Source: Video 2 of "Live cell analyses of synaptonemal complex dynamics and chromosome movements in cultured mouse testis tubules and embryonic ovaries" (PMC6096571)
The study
The authors made transgenic mice expressing SYCP3, a component of the axial/lateral elements of the synaptonemal complex, fused to mCherry. They film living meiotic cells inside cultured testis tubule fragments and embryonic ovaries to study nuclei and chromosomes during meiotic prophase.

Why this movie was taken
It is one of several short recordings of oocytes that share a cyst. It shows two oocytes in early meiotic prophase in a cultured ovary from an embryonic day 16.5 mouse. According to the text, females for live imaging carried the N-terminally tagged transgene (mCherry-SYCP3, called CSYCP) on a wild-type background, and ovaries were kept in basement membrane extract at 37 °C. The signal, shown in grey, is mCherry-SYCP3, which marks the chromosome axes. Single panel, one confocal plane, 2 s between frames, about 2 min in total; the printed clock is in h:min:s. No scale bar is given.

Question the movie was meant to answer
How do the labelled chromosome axes and the nuclei of two oocytes in one cyst behave over time, and how do the two compare?

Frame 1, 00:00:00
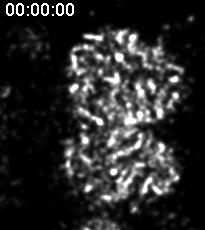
Two sister oocytes lie against each other in a fetal ovary, their nuclei nearly touching at a narrow waist. Germ cells in a cyst descend from incomplete divisions and, in other work, stay joined by cytoplasmic bridges, so they tend to enter meiosis together; no bridge is labelled here. Inside each nucleus, mCherry-SYCP3 has assembled along the chromosome axes, the protein cores from which chromatin loops extend and which become the lateral elements of the synaptonemal complex as homologues pair and synapse.

In mouse meiosis generally, telomeres attach to the nuclear envelope, where SUN1–KASH5 complexes connect them to dynein on cytoplasmic microtubules. Those motors pull chromosome ends along the envelope, helping homologues meet and perhaps resolving entanglements. The movie tests how axes and whole nuclei move, and whether cyst-mates move alike.

Both nuclei now carry many short rods and dots, plus a few longer curved axes, such as the one crossing the lower nucleus. Because this is a single optical plane, dots may be axes seen end-on and short rods may be partly sectioned, so the pattern fits early prophase but cannot stage it precisely. Brighter stretches could be synapsed or overlapping axes. Neither nucleus shows obvious clustering of its axes to one side, and motion cannot yet be judged.

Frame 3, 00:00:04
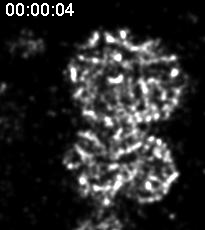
The peripheral axes of the upper nucleus are circulating together, in the way expected if the nuclear envelope, or the chromosome ends held on it, is being driven around. Over 4 s its left-edge rod slid toward the lower oocyte, axes at the top shifted left, the right-edge spot climbed and those near the waist moved right: a counterclockwise turn of roughly ten degrees. The nucleus stayed in place, so drift of the tissue cannot explain this. The bright spot and bent axis nearer its centre barely moved, although the latter unfolded into a shallow curve, arguing against purely rigid rotation.

In the lower nucleus, the long curved axis held its position while spots along the lower left edge moved the opposite way, without a clear turn of the whole nucleus. Dynein pulling through SUN1–KASH5 is the probable motor, but it is unlabelled. Axes that appeared or vanished may simply have crossed the focal plane, since SYCP3 cores are unlikely to assemble or dismantle in seconds.

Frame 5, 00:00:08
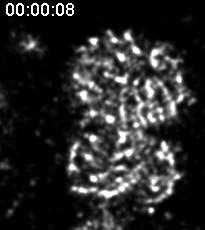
The upper nucleus did not keep circulating. Its right-edge spot climbed a little further until 6 s, then fell back past its 4 s position, while bright axes at the top returned rightward and the left-edge rod stopped descending. Axes near the centre turned back with the margin, by about five degrees, so the whole chromosome set reversed: the earlier turn was one swing of a back-and-forth movement. Meanwhile the axes also slid right by about 5% of the nuclear width, roughly twice as far as the nuclear outline. The chromosomes are therefore probably rolling out of the plane as well as turning within it. Near the upper right, axes now form a tight hook, suggesting local bending on top of the shared motion.

The lower nucleus hardly turned, but its landmarks stepped right together by about 3% of its width between 4 and 6 s, in the same direction as its sister. A long arc appeared at its bottom, probably tilted into the focal plane rather than newly assembled. Competing dynein pulls on different chromosome ends could explain the reversal. The cyst-mates are not turning in step, although they shift sideways together here.

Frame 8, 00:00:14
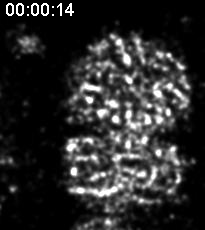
The upper oocyte's nucleus keeps rocking rather than circulating, while its chromosomes slide steadily to the right. Until 10 s its top axes swung left while the left edge descended and the right edge rose, then by 12 s the top had swung back right, and by 14 s the left edge descended again. Each swing was about four degrees and was shared by rim and centre. These repeated reversals support alternating pulls on envelope-attached chromosome ends, probably by dynein. Over the same 6 s the axes moved right by about 5% of the nuclear width, although the nuclear outline hardly moved. That fits the nucleus, or the chromosomes along its envelope, rolling about an axis lying in the plane.

The hook at its upper right straightened within 2 s, so individual axes also flex. Long waist-side threads were replaced by a row of dots, probably axes now cut end-on, as rolling would do; a slight focus shift could contribute.

The lower nucleus remains steadier: its left-edge spot and most of the bottom arc held position. Yet the curved left-edge axis gave way by 10 s to rods pointing inward from the periphery, consistent with end attachment, and interior axes rearranged. The cyst-mates still move differently.

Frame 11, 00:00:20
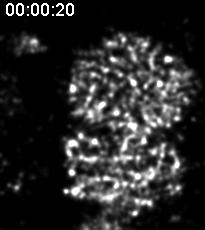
The upper nucleus swings back clockwise, by roughly ten degrees until 18 s, then pauses. Until 16 s its upper-right axes barely turned; by 18 s they had shifted right and toward the waist while the left-side arc rose, and the centre turned with them. By 20 s the bright upper-right spot had slipped back slightly. Its axes, including the central spot, also slid right again by about 4% of the nuclear width inside an outline that moved less than 1%. Continued rolling explains this better than displacement of the whole nucleus. An upper-right loop opened into a curve within 2 s, showing again how flexible the axes are; the long left-side arc was then replaced by short pieces, probably by tilting out of the plane.

The lower nucleus keeps its left-edge spot and mid-nuclear horizontal axis nearly in place, with only a slight leftward creep of its axes. Beside the waist, however, a dot became a bent rod while its neighbour stayed put, so one axis probably tilted locally, which a focus shift alone would not easily explain. The sisters therefore still look independently driven, although dynein and the bridge remain unseen.

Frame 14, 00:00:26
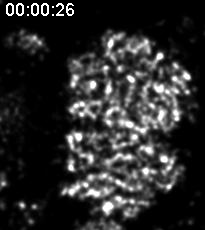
The upper nucleus makes a gentle clockwise turn while the lower one slides left. Over the last two steps the upper left-edge spot climbed and the upper-right and right-edge axes shifted outward and down, a turn of about seven degrees shared by rim and centre. A bright spot at the upper right seems to jump left in the last step, against this turn. Another axis end may have tilted into the plane there, so the spot's identity is uncertain.

Central and left-edge landmarks of both sisters also shifted slightly up, down and up again together, but so did the neighbouring labelled cell. That shared bob is probably tissue or stage movement.

The lower nucleus's axes moved left by about 5% of its width, roughly twice as far as its outline, without a net turn, so its chromosomes probably slid or rolled relative to the nucleus, as its sister's did earlier in the other direction. Its long arched axis broke into fragments at 24 s, then a similar beaded arch was back 2 s later, as was a thread beside the waist in the upper nucleus. Such quick recovery supports tilt or focus change over SYCP3 disassembly.

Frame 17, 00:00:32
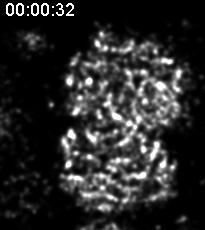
Both nuclei shift left together while each turns slightly clockwise. The upper nucleus's swing is partial and uneven, strongest near the waist: a bright waist-side axis travelled left and away from the lower sister, fastest up to 30 s and then slowing, while the upper-right axis moved right, slipped back by 30 s and advanced again. These opposite movements cannot come from tissue drift. The right edge did not clearly descend, however, so uneven pulls on chromosome ends, probably by dynein, fit better than rigid rotation.

The lower nucleus turns mainly in the last step, by about six degrees: its left side rose and its bottom axes moved left. Before that, a hook near its upper left edge opened into a separate spot and rod, and a branched figure at 28 s gave way to roughly parallel axes, probably through bending, overlap and tilt.

The outlines of both nuclei moved left by about 2% of their width. The neighbouring cell did not follow sideways, although it rose slightly, so this is movement of the pair relative to that neighbour. Axes of both sisters appear to cross at the waist, but in one plane this shows neither contact nor a bridge.

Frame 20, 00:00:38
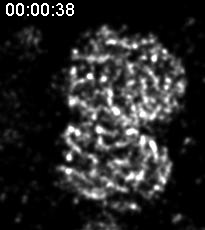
The upper nucleus extends its clockwise turn by about seven degrees, mostly between 34 and 36 s, and its chromosomes slide right against its outline. Its left-edge spots held until 34 s, then rose away from the lower sister through 38 s, while the upper-right axes shifted outward and toward the waist by 36 s. The centre turned with the rim. The axes moved right by about 3% of the nuclear width while the outline moved left by about 2%; that slide offsets the leftward motion a turn would give the waist side, which is why the waist axes seem to lag. Rolling out of the plane is the likeliest reason. The whole outline also rose slightly, as did the neighbouring cell, so that part is probably tissue movement.

The waist-side axis joined up into a long curve that by 38 s was a bright spot and short pieces, as expected if a continuous core bends and tilts through the plane. Likewise, a group of short, nearly parallel rods appeared toward the right of the waist at 36 s and was gone 2 s later.

In the lower nucleus, the left-edge spot rose by 34 s and then largely stopped, before its sister's left edge climbed, so the two are driven separately. Its interior axes changed from long threads to a looped pattern at 36 s, then shorter curved segments.

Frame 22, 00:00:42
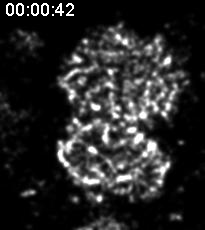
Both sisters turn clockwise at once. The upper nucleus turns about eleven degrees: its left-edge spots rose and curved inward, and the bright upper-right axis slid right and, by 42 s, slightly down. Its centre turns as far as its rim, so the pull reaches the interior chromosomes too. The axes also slid right by about 5% of the nuclear width while the outline edged left, which cancels the leftward motion expected at the waist; a bright spot there hardly moved. Turn plus roll, probably from dynein pulling on chromosome ends, explains this without separate lagging chromosomes. A curved axis on the left lengthened in the plane, and by 42 s its outer end met another axis at a small outward point, as might happen if attached ends are pulled outward.

The lower nucleus is not merely rearranging locally. Its left-side axes climbed while spots to the right of the waist stayed nearly fixed, as in a clockwise turn of about ten degrees pivoting near those spots; fast reshaping makes the angle uncertain. By 42 s a long curved axis follows its left edge, where a short rod lay at 40 s, while a thin thread crosses its interior. The neighbouring cell shifted little, so drift cannot produce these turns.

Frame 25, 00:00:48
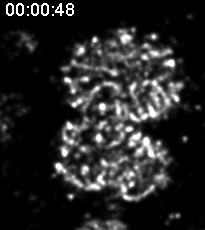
The sisters' chromosome axes now slide in opposite directions across the waist while their nuclear outlines stay nearly in place. From 42 to 48 s, the upper nucleus's axes moved right by about 4% of the nuclear width, without a net turn, while the lower nucleus's moved left by a similar amount; its upright rod near the waist moved left, shrinking to a spot by 48 s. The neighbouring cell moved toward the lower oocyte but not sideways, so drift cannot explain this shear. Because the outlines moved 1% or less, the chromosomes are sliding within the nuclei, or each nucleus is rolling, rather than the nuclei being displaced. It supports separate forces on each nucleus, probably dynein pulling.

A long arch in the upper nucleus formed by 44 s and persisted while travelling, showing that a continuous axis can stay in plane.

The lower nucleus also made a partial counterclockwise turn of about four degrees, mainly at its margin: its left-edge axis descended and its upper-right axes moved left and slightly up, while the bottom-right arc, in view from 44 s, stayed nearly fixed.

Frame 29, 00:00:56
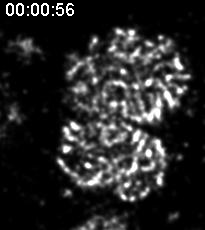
The upper nucleus rocks sharply and, this time, is itself displaced to the right. Between 48 and 50 s it turned counterclockwise by about eight degrees, its upper-left axes dropping and its upper-right axis lifting; from 52 to 54 s it turned back by about as much. Centre and rim moved alike, although the return was clearer in the centre. Such quick opposite swings suggest that the balance of pulls on chromosome ends, probably by dynein, flips within seconds. The nuclear outline and the axes both moved right by about 4% of the nuclear width, so here the nucleus as a whole shifts. The neighbouring cell moved only toward the lower oocyte, which would not carry it sideways.

The arch tightened into a hook by 50 s and travelled largely intact, so this axis can bend and move without leaving the plane. Beside it, a second, wider arch was continuous at 52 s but spots and rods by 54 s, probably through tilt.

The lower nucleus's counterclockwise turn has not continued. Its left-edge spot held, then rose slightly. The bottom-right arc became a loop, an arc again, then beads in the same place, suggesting local bending and tilt while the nucleus itself moved little.

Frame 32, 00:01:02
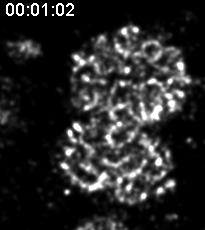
The lower oocyte's nucleus is displaced to the right and downward, with its right side moving most. The bright spot inside its right margin moved outward and down in every step, and the right-edge spots descended too, from 58 s onward. Between 58 and 60 s almost every part moved the same way, by about 3% of the nuclear width; the left-edge spots went less far, so a clockwise turn of only a few degrees accompanies the shift. The outline moves with the axes, so the nucleus itself is carried. The upper outline shifts right as well and the neighbouring cell moves slightly down, so part of this may be shared by the tissue; uneven dynein pulls could add the rest.

The upper nucleus nearly pauses: its central and top spots held until 58 s, and only the final step brought a modest rightward shift. Its arch lasted to 58 s, flattened into a row of short pieces by 1:00, then was lost. A closed ring near the top appeared within 2 s, probably a bent axis, or overlapping ones, tilted into the plane. The lower nucleus's bottom-left arc broke into beads and then rejoined, again favouring tilt over SYCP3 disassembly.

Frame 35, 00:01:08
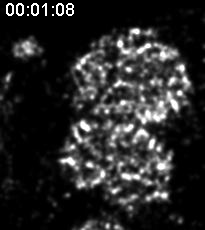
The lower oocyte's clockwise swing becomes more coherent as its lagging left side joins in, adding about eight degrees in 6 s. Its bright upper-left spot travels right in every step, left-edge signal sits higher by 1:08, and the bottom-right axes shift down and left. The bright right-side spot moves out, back, then down, so the turn remains uneven, but the centre turns too. The neighbouring cell stays nearly in place, so drift cannot explain these different directions.

The upper nucleus turns the same way more slowly, by about five degrees, mostly in the last step. Its top pair of spots moves steadily right and the waist side changes little; the axes around its centre turn as far as its rim, so this is a small turn of the whole chromosome set rather than sliding of one envelope region. Both sisters now show clockwise motion together, but this brief overlap does not establish coupling through a bridge; separate dynein pulling remains plausible.

The upper ring is gone by 1:04. A waist-side curve in the lower nucleus becomes a nearly closed loop, then separate pieces by 1:08, when both nuclei look more dotted. Bending and tilt probably explain this, perhaps helped by a focus change, since surrounding tissue also changes appearance.

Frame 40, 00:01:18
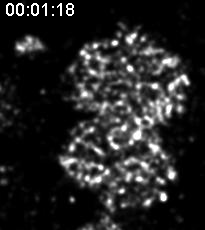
The upper nucleus turns clockwise on several sides at once, by about twelve degrees over 10 s. Spots at its top move right and outward while its upper-left edge rises. A waist-side spot drifts left between 1:10 and 1:16, and the bright rod right of the waist moves toward the lower sister. The bright central spot stays almost fixed because it lies near the pivot; axes around it turn as far as those at the rim, so the chromosome set rotates nearly as a unit. Tissue drift, a slight rise of the neighbouring cell, cannot produce this pattern. The turn advances unevenly, and by 1:18 the waist-side rod slips back slightly, consistent with several envelope-attached ends being pulled in the same sense, probably by dynein.

The lower nucleus loses its coherent swing: its left-edge spot descends until 1:14, then climbs, while the right-side spot continues outward and down. The sisters' brief agreement thus did not last, weakening the case for coupling.

Near the waist, an axis loop recurs in the lower nucleus, reshaping repeatedly and becoming a clear ring by 1:18. It may be one bent axis or several overlapping ones.

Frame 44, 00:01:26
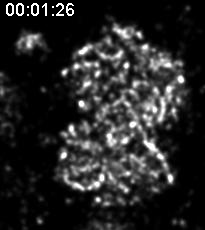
Both nuclei swing to the left together, and each turns slightly counterclockwise. The upper nucleus stops its clockwise swing and partly reverses: the top and central spots slip left by 1:20, then hold sideways, the upper-left edge descends and moves outward, and a lower-left spot shifts down and right at the end. The reversal is only about three degrees, probably as dynein pulls on chromosome ends rebalance.

The lower nucleus turns counterclockwise by about six degrees, most of it by 1:20. Its upper-left spot descends and moves outward, most in the last step; the right-side spot holds until 1:22, then also descends, so a local pull adds to the turn. The lower outline moves left by about 5% of its width and the upper by about 2%. The neighbouring cell rises instead, so simple drift of the whole field does not explain the shared sway; being pushed or pulled together by the surrounding tissue could, and does not require a bridge.

The waist ring opens, becomes a U, then breaks into beads. By contrast, the lower-left arc joins from beads and persists, following the nuclear margin. By 1:26 a beaded line also runs along the right margin, perhaps one long axis or several aligned near the envelope.

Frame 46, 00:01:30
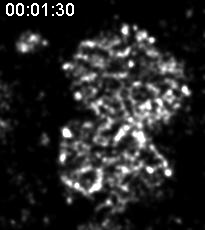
The sisters now turn in opposite senses, each the reverse of its recent motion. In the upper nucleus, the left-edge spot rises, the top moves right and the right-edge spot descends, fast then slower. Its lower-left spot waits until the last step to climb outward, while the central spot shifts only slightly: a clockwise turn, unevenly timed. In the lower nucleus, the upper-left spot descends, the lower-right spot rises, mostly by 1:28, and a thick axis slides toward the waist: a counterclockwise turn. Surrounding tissue barely moves, so drift cannot explain this.

Opposite turns carry both waist-facing sides left, like meshed gears, unlike the shear at 42–48 s. Contact or shared cytoskeletal flow could do this, but independent dynein pulls could too.

A rod and U-shaped axis in the upper nucleus join into one wavy thread at 1:28, then separate, while the lower nucleus's left arc closes toward a ring by 1:30; bending, tilt or overlap probably explains both.

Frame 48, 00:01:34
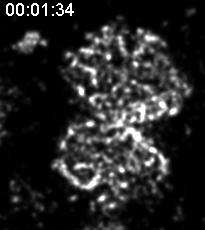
The upper oocyte keeps turning clockwise, by about eleven degrees in 4 s. Its top spots move right, its left-edge spot climbs fast then slower, its lower-left spot climbs steadily, and its right-edge rod descends by 1:32 before becoming hard to follow. The axes around the centre turn at least as far as the rim. The central spot steps right only until 1:32, so a small displacement accompanies the turn.

The lower nucleus reverses: until 1:32 it turns slightly clockwise, by about four degrees, with its left-edge spot rising and its bottom axes shifting left. By 1:34 an axis inside its right margin rises and interior axes reshape, without a clear turn of the whole. The sisters' opposite senses therefore ended within seconds, while the upper turn carried on unchanged, which favours separate pulls, probably by dynein, over gear-like contact.

The lower-left loop closes at 1:32, then opens into a U with a separate rod. Its outer end now protrudes from the nuclear margin, as if an attached end were pulled outward. In the upper nucleus, a rod and spot on the left become one elbowed axis, probably through tilt.

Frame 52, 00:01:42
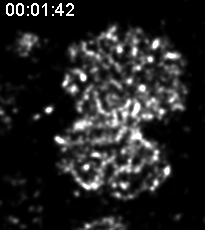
The upper oocyte extends the clockwise swing begun near 1:26, now for about 16 s and roughly 40 degrees in all, as if one direction of pull, probably dynein's, keeps the upper hand. Its upper-right axis slides right and down throughout and an axis at its top follows, fastest after 1:40. The left-edge spot rises by 1:36, stalls, then climbs again in the last step. A central pair of spots stays nearly fixed because it lies near the pivot: axes around it turn as far as those at the rim, so the whole chromosome set is carried round together. The neighbouring cell drifts slightly left, so drift cannot explain this.

The lower nucleus makes no net turn: its right margin largely holds after 1:38, while an upper-left axis shifts right. By 1:42 an axis end protrudes beyond its upper-left margin, perhaps pulled outward, whereas the earlier lower-left protrusion is lost. A triangular loop, probably bent or overlapping axes, persists from 1:36 to 1:38, then breaks up. Tilt is likely, but a focus shift may contribute, since a neighbouring nucleus also gains a clearer outline.

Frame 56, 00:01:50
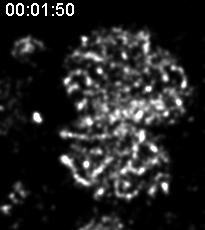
The lower oocyte's nucleus first holds or dips slightly counterclockwise, then swings clockwise by about nine degrees. At 1:44 its upper-left axis end dips and its right-edge spot rises; after that the left-side ends climb while the right-edge spot descends, fastest between 1:46 and 1:48 and then nearly stopping. Its interior spot stays almost fixed near the pivot, but the interior axes turn with the margin, as expected if pulls on chromosome ends, probably by dynein, carry the whole set. Neighbouring tissue shifts too little to explain this.

The upper nucleus's long clockwise swing fades after 1:44. Instead, its axes slide right throughout, from the top through the centre to the waist, by about 5% of the nuclear width, while its outline moves only about 1%. The chromosomes are therefore again rolling or sliding along the envelope. The sisters no longer turn together: one turns while the other slides.

In the lower nucleus, the protruding upper-left end now leads into a long axis crossing inward at 1:48 and 1:50, strengthening the case that it is an attached end. Another tip juts from the bottom margin at 1:44 and 1:46, then curls and is lost.

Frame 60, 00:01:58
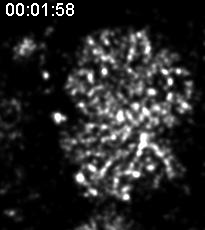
Each nucleus makes one quick swing and reverses, but in opposite senses. The lower nucleus turns clockwise by about seven degrees between 1:52 and 1:54, its bottom-edge spots moving left, then rocks back by about six: by 1:56 those spots edge right while its left-edge spot descends and the waist spot slips left. In the same 1:52–1:54 step the upper nucleus turns counterclockwise by about seven degrees, its left-hand spots dropping and its right-hand spots rising, between two smaller clockwise moves. Opposite, simultaneous swings cannot come from drift and fit separate pulls, probably by dynein. Both outlines also shift right by about 3% of their width.

In the last step the lower nucleus's left-edge, waist, interior and bottom spots all shift right, while the upper nucleus's central spots and the upper-left neighbour barely move. At the top of the upper nucleus an axis loop forms by 1:54, widens, then becomes two upright rods by 1:58.

In the lower nucleus, the waist spot extends into a long axis by 1:54, then beads and bends while its waist end hardly moves, as expected of an attached chromosome end. A second axis along the right margin meets it there by 1:58; neighbouring attachments or overlap could explain the fork. The left-hand thread lost after 1:54 probably tilted away, although a neighbouring nucleus's new outline suggests some focus change too.

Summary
Two oocytes in early meiotic prophase keep their chromosomes in constant motion while their nuclei stay side by side. mCherry-SYCP3 marks the chromosome axes. In mouse meiosis generally, axis ends attach to the nuclear envelope and SUN1–KASH5 links them to dynein (PMC10071310). That machinery is unlabelled here, so dynein is the probable motor.

The upper nucleus rocked back and forth from 0:00 to 0:14, then turned mostly clockwise: about 18 degrees at 0:34–0:42, and about 40 degrees at 1:26–1:42, with reversals at 0:48–0:50, 1:18–1:26 and 1:52–1:54. It netted roughly a quarter-turn. Its axes also slid rightward through the focal plane by about 40% of the nuclear width in total, while its outline ended only about 6% further right, so it was probably rolling out of the plane too. The lower nucleus swung both ways: clockwise around 0:30–0:42 (probably), 0:56–1:08 and 1:44–1:50, counterclockwise at 0:42–0:48 and 1:18–1:30, netting only about 30 degrees clockwise.

Rim and centre usually turned alike, so much of the motion carries the chromosome set together, with local sliding on top. Axes also bent, looped and straightened within 2 s. Many apparent breaks and rejoinings were probably tilt through the single plane, since SYCP3 cores are unlikely to disassemble that fast.

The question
The movie answers partly. Axes in both nuclei flex and slide within seconds, and both nuclei turn and reverse without separating. The sisters share this kind of movement, but their turning is unrelated step by step (correlation near zero), and only the upper one kept a strong net direction. Their axes slid oppositely at 0:42–0:48, and they turned in opposite senses at 1:26–1:30 and 1:52–1:54; shared clockwise spells, such as 0:38–0:42 and 1:02–1:08, were brief.

What they do share is a slow side-to-side sway of their outlines, by about a tenth of the nuclear width. The neighbouring cell also moved, mainly up and down, so tissue movement cannot be dismissed for displacements, although it cannot produce turns or opposite slides. One plane cannot follow individual axes for long, measure three-dimensional rotation or exclude weak coupling, and with one pair, no scale bar and no labelled bridge, nothing general follows about cysts.

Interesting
1. The upper chromosome set kept turning and rolling mainly one way while its sister reversed. In mouse spermatocytes, random telomere movement is superimposed on one-directional nuclear rotation, and both need microtubules (PMC4263375). A lasting imbalance of pulls in one oocyte could do this. Fairly sure of the turn, moderately of the roll, since only one plane is seen. Track axes in fast 3D with labelled telomeres, then depolymerise microtubules or remove KASH5.

2. Axis ends protruded beyond the lower nucleus's margin (1:34, 1:42–1:50), one leading into a long inward axis. Pulling may locally deform the envelope. Fairly sure of the protrusions, less of the cause, since no envelope is labelled. Image lamin, SUN1 and microtubules together; depolymerise microtubules.

3. The two outlines swayed sideways together with a period near 50 s, and the neighbouring cell rose and fell at a similar pace but out of step. Surrounding tissue may be rocking the pair, or a shared cytoskeleton may link them; in spermatocytes, actin drives oscillation of nuclear shape (PMC4263375). Moderately sure of the sway, unsure of the cause, with little more than two cycles. Film many pairs with somatic cells labelled, then inhibit actin or cut bridges by laser.

